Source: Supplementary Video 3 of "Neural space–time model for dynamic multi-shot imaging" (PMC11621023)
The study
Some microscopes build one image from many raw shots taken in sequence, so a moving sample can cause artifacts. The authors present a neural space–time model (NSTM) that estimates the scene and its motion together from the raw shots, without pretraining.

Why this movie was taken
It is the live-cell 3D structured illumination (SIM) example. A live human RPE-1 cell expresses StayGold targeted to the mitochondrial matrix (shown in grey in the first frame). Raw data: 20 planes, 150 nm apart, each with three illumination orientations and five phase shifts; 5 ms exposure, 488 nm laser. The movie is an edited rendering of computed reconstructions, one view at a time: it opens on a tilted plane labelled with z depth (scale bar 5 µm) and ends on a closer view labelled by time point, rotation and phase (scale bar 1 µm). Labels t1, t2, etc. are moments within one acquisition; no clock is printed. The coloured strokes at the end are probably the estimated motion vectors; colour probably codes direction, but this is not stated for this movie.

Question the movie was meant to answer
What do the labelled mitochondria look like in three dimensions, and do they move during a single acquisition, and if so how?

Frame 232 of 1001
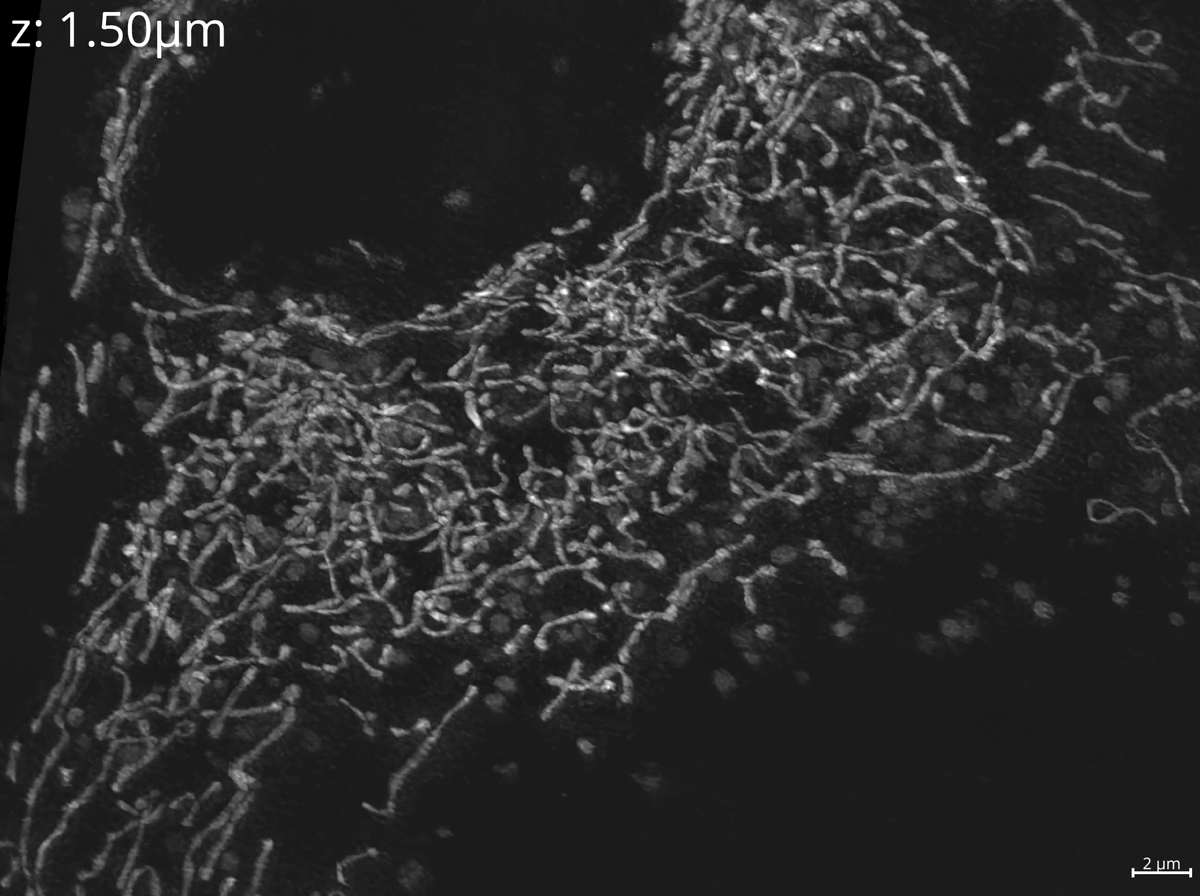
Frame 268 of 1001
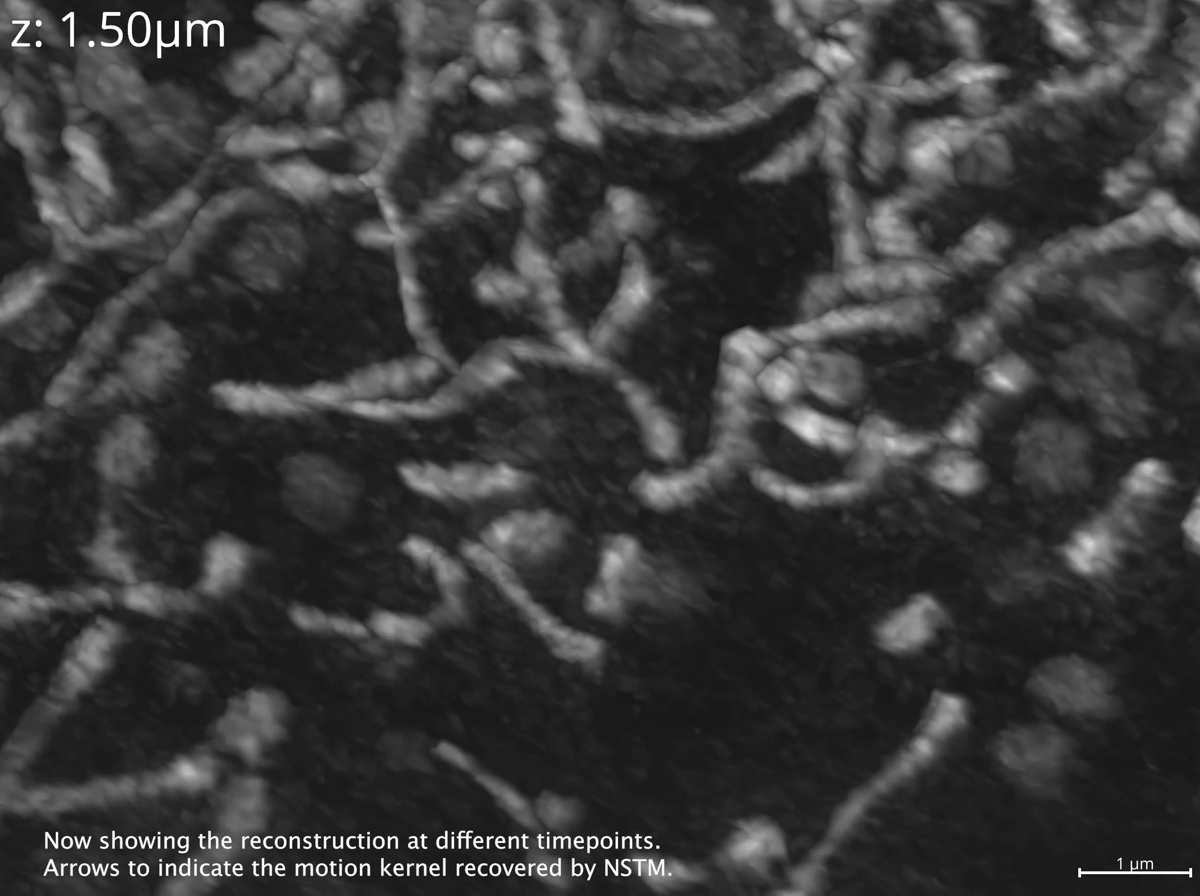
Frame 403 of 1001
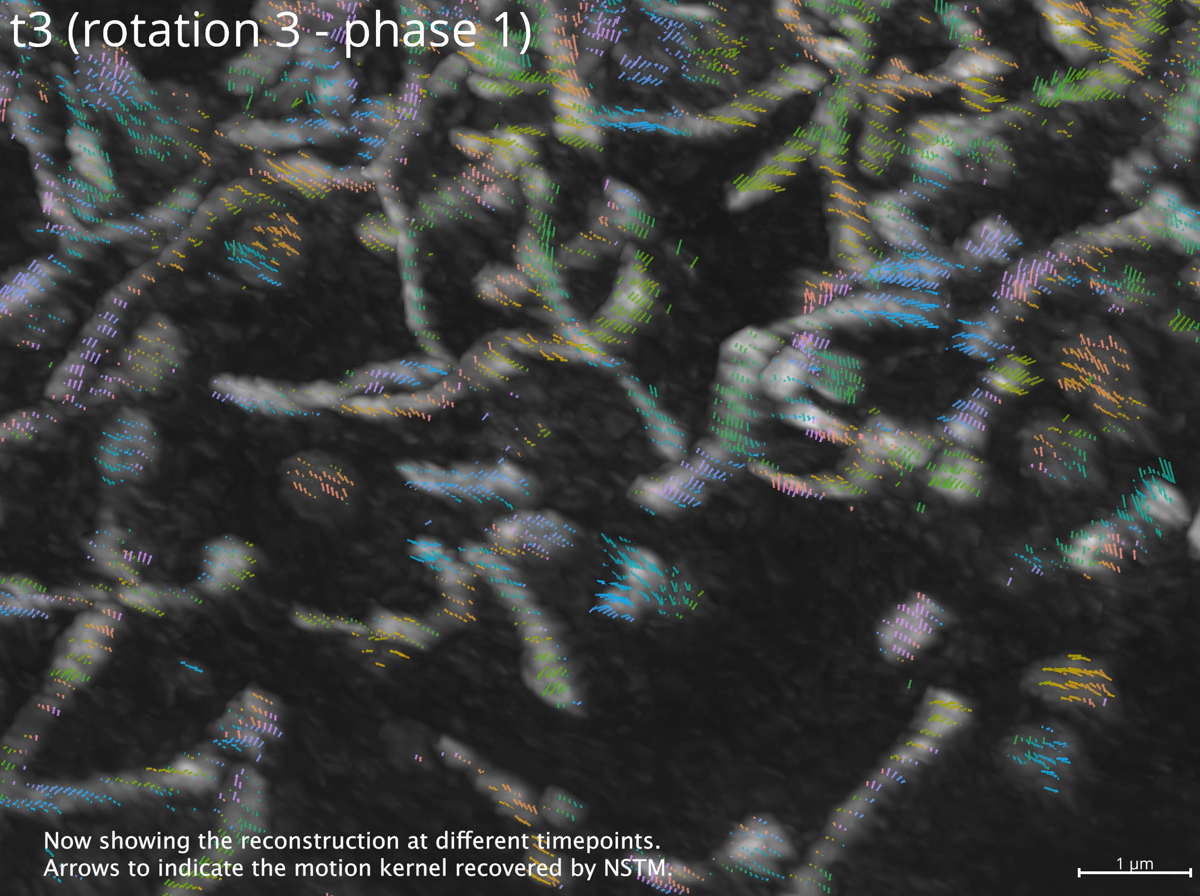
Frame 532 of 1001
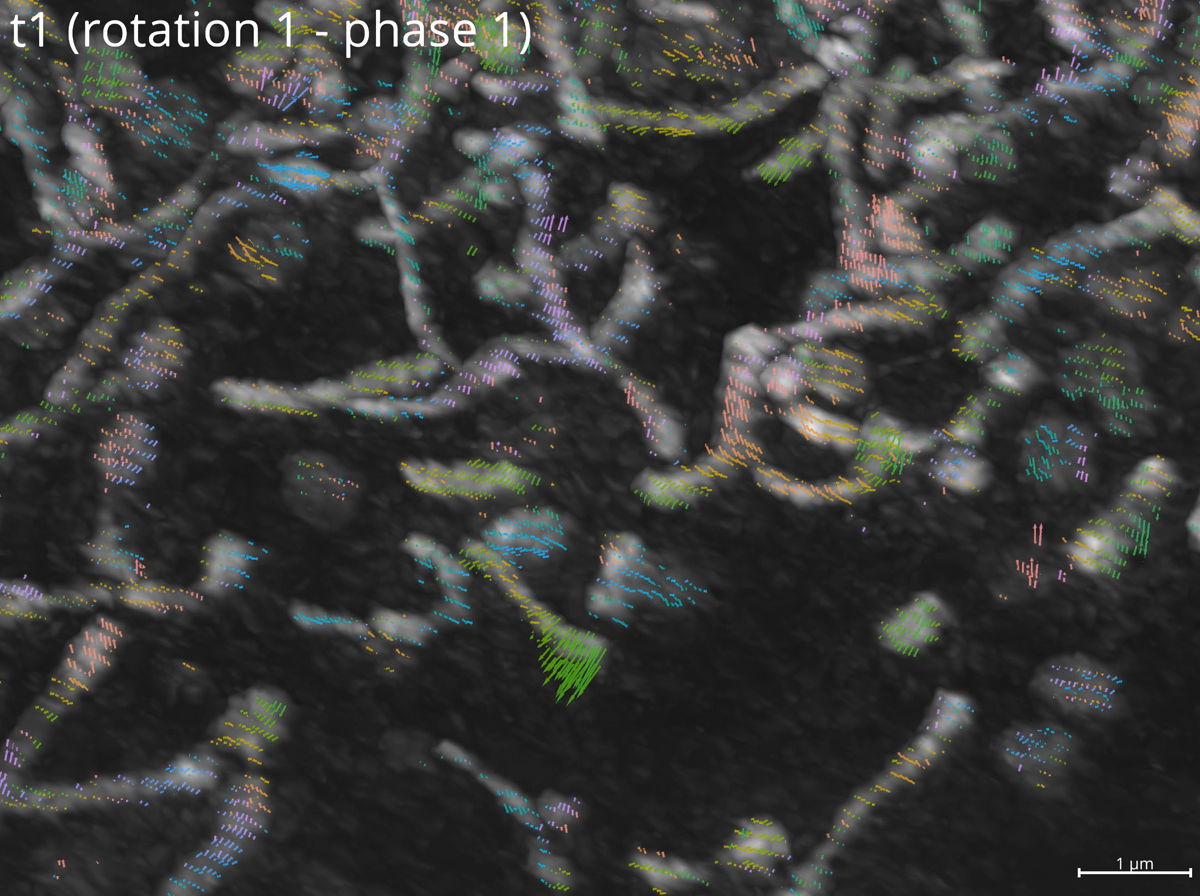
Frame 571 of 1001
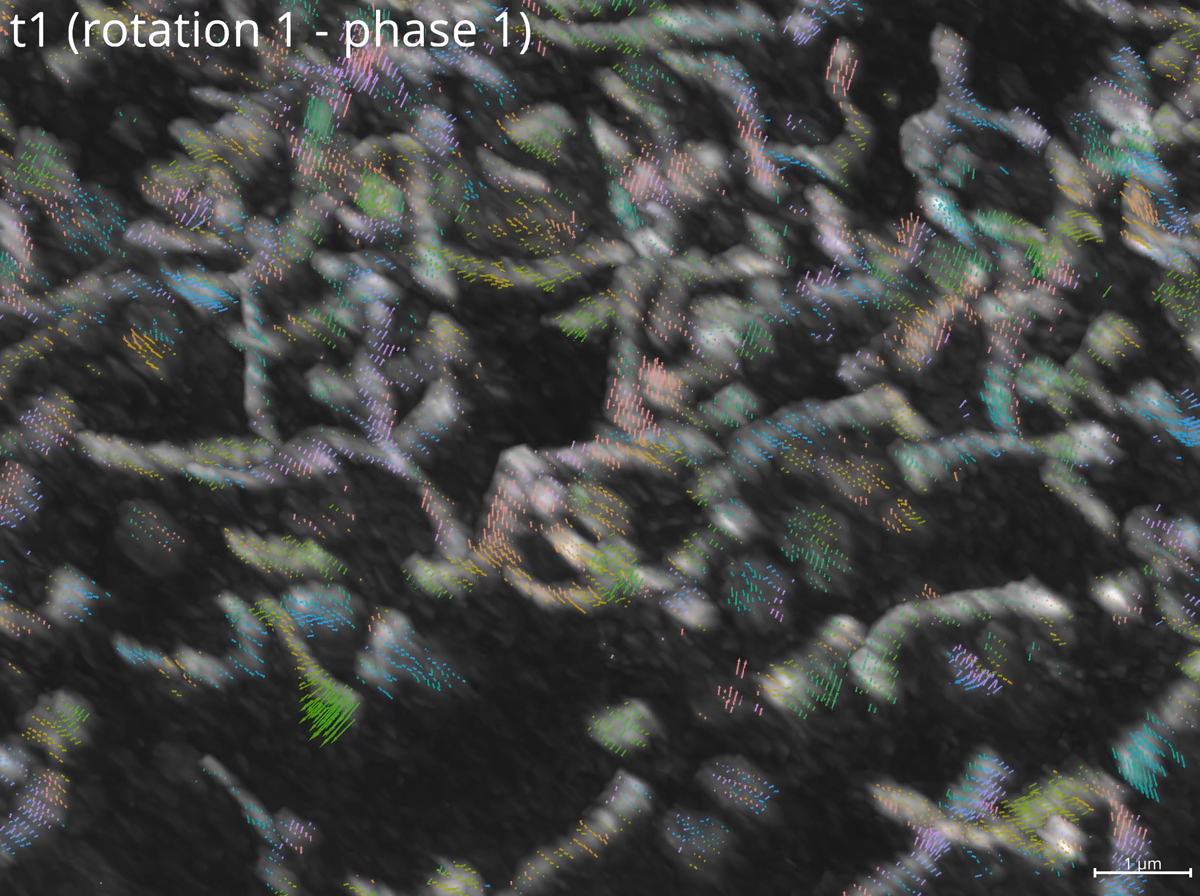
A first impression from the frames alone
Many mitochondria nearly reverse direction between the first and second interval instead of merely changing course. Seen: between the two vector sets (frames 343 and 372), direction codes on many bodies switch to roughly the opposite direction, judged from arrowheads in the closer views. These include the bright piece by the junction, the forked tubule, parts of the branched network and some round bodies. The swinging short tubule does not swing back. Established: independent position error at the middle time, or motion confined around a rest position, both make successive displacements anticorrelated, whereas sustained motor transport makes them persistent. Inference: most of the cell-wide motion may be elastic recoil around tethers, or orientation-dependent estimation error, with only a few true movers such as the pivoting tubule. The notes reported changed directions but not this near-opposition.

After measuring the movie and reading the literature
Motion arrows often reverse in one patch
In one patch of one living cell, 45% of 252 small tiles of a computed motion map point back the way they came about three seconds later, but a second close-up of the same cell shows no such excess, and the pattern is what jiggling in place or position error would give.

The deciding tests could not be run: no fixed cell, static simulation or permuted orientation order is among the movies. What follows is a pattern in computed arrows; its cause is untested.

Reversal is there in 1 of 2 fields of one cell. In the margin field, about 113 of 252 arrow tiles (45%) turn by more than 135 degrees between the two intervals; mean cosine -0.27, interval -0.38 to -0.16. Shuffled pairings give a cosine near zero, and two other readings of the colours give -0.24 and -0.25. It is equal in all quadrants and survives removal of the mean shift. The forked-tubule stem reverses in 5 of 6 tiles, the left network in 9 of 20. The swinging tubule turns by 6 degrees, so the method recognises a continuing mover. Tiles are not mitochondria, so I make no count of mitochondria.

Against extending it: the second close-up (115 tiles) shows no excess reversal, +0.12 (-0.06 to 0.30), and its inkier tiles are more forward; the margin effect also weakens in larger tiles. In the ER movie it is carried by 1 of 5 acquisitions.

What could it mean? Three unrelated positions alone would give 48% reversals, so jiggling in place and position error both fit. The interval is about 2.8 s, inferred from Methods.

In 1 of 3 regions of Extended Data Fig. 4, a curved tubule goes out at t2 and returns at t3, and the widefield panel, made from raw images without the model, looks the same (by eye). At least one reversal is thus real, drawn by the paper without remark.

Other tests point to error tied to illumination orientation. ER second-interval kernels repeat direction across acquisitions (0.31, 0.23, 0.28) where raw images do not (0.13, -0.14, 0.03), and they oppose the next acquisition's first-interval kernel (-0.14) as much as their own (-0.15), so adjacency in time is not needed. But first-interval kernels do not repeat beyond one acquisition, one cross-pair has the wrong sign, and ER arrows follow raw widefield shifts at all ten valid steps (0.51-0.76).

My reading: confined jiggle plus position error with a few real one-way movers (58%); orientation-linked error dominant (32%). Elastic tethers are not shown. The nearest paper I opened is the source itself; reports on endosomes and mitochondrial fluctuations (PMC8394768, PMC10008531) I saw only as abstract openings. This is a caution about reading such arrows as transport, not a new phenomenon.

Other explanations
1. Orientation-linked estimation error dominates (~32%). Each time point uses one illumination orientation, and planes are merged in time. For: ER t2-t3 kernels repeat direction in separate acquisitions (mean-removed cosine 0.31, 0.23, 0.28 at lags 1-3; raw widefield 0.13, -0.14, 0.03); and a t2-t3 kernel is as opposed to the next acquisition's t1-t2 kernel (-0.14, and -0.16 at lag 3) as to its own (-0.15). Reversal that does not need adjacency in time suggests a fixed error. Against: t1-t2 kernels repeat only at lag 1 (0.23, 0.00, 0.00); t1-t2 versus later t2-t3 is slightly positive (0.07, 0.14, 0.05), where a fixed error predicts negative; ER arrows agree with raw widefield shifts (0.51-0.76 at all ten valid steps).

2. Purely elastic recoil around tethers (~6%). For: the one curved tubule. Against: nothing separates recoil from other confined motion; tethers are not imaged.

3. Uniform stage or illumination offset (~2%). Against: survives mean removal.

4. Reading or playback artefact (~2%). The replay at 461-531 could mislead, but both sets were measured in forward play.

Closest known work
Nearest opened: PMC11621023 (the source): same cell and kernels, one out-and-back tubule drawn; what is left as new is only the turning statistic for one field. Not opened, abstract openings only, so leads and not tests: PMC10008531 (mitochondrial shape fluctuations and mobility depend on the cytoskeleton, Xenopus melanocytes), PMC8394768 (endosomes switch between persistent and anti-persistent motion or jiggle in place), PMC8303845 (anti-persistent subdiffusion in cell extracts), PMC7935954 (wiggling versus directional movement of plant mitochondria).

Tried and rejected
HSV and first Luv colour fits failed at the lavender-pink gap and were redone; a check returned nothing and was rerun as 23. The fitted tilt was too large to be geometric, so two other codings were used. ER '31 to 12' cosine 0.94 is a display repeat (rotation-1 frames draw the coming t1-t2 kernel), rejected as persistence; the same repeat makes the raw-agreement values at steps 3, 6, 9 and 12 invalid. My label 'across' in checks for NSTM kernels is therefore non-adjacent; a check replaces it. Raw ER widefield shifts are noisy (self-test recovered an imposed shift) and give cosines of only -0.08 to -0.16, no stronger within an acquisition than across. Main-movie grey images were not registered independently, because arrows lie over them; figure panels could not be loaded for measurement, so the widefield check is by eye.

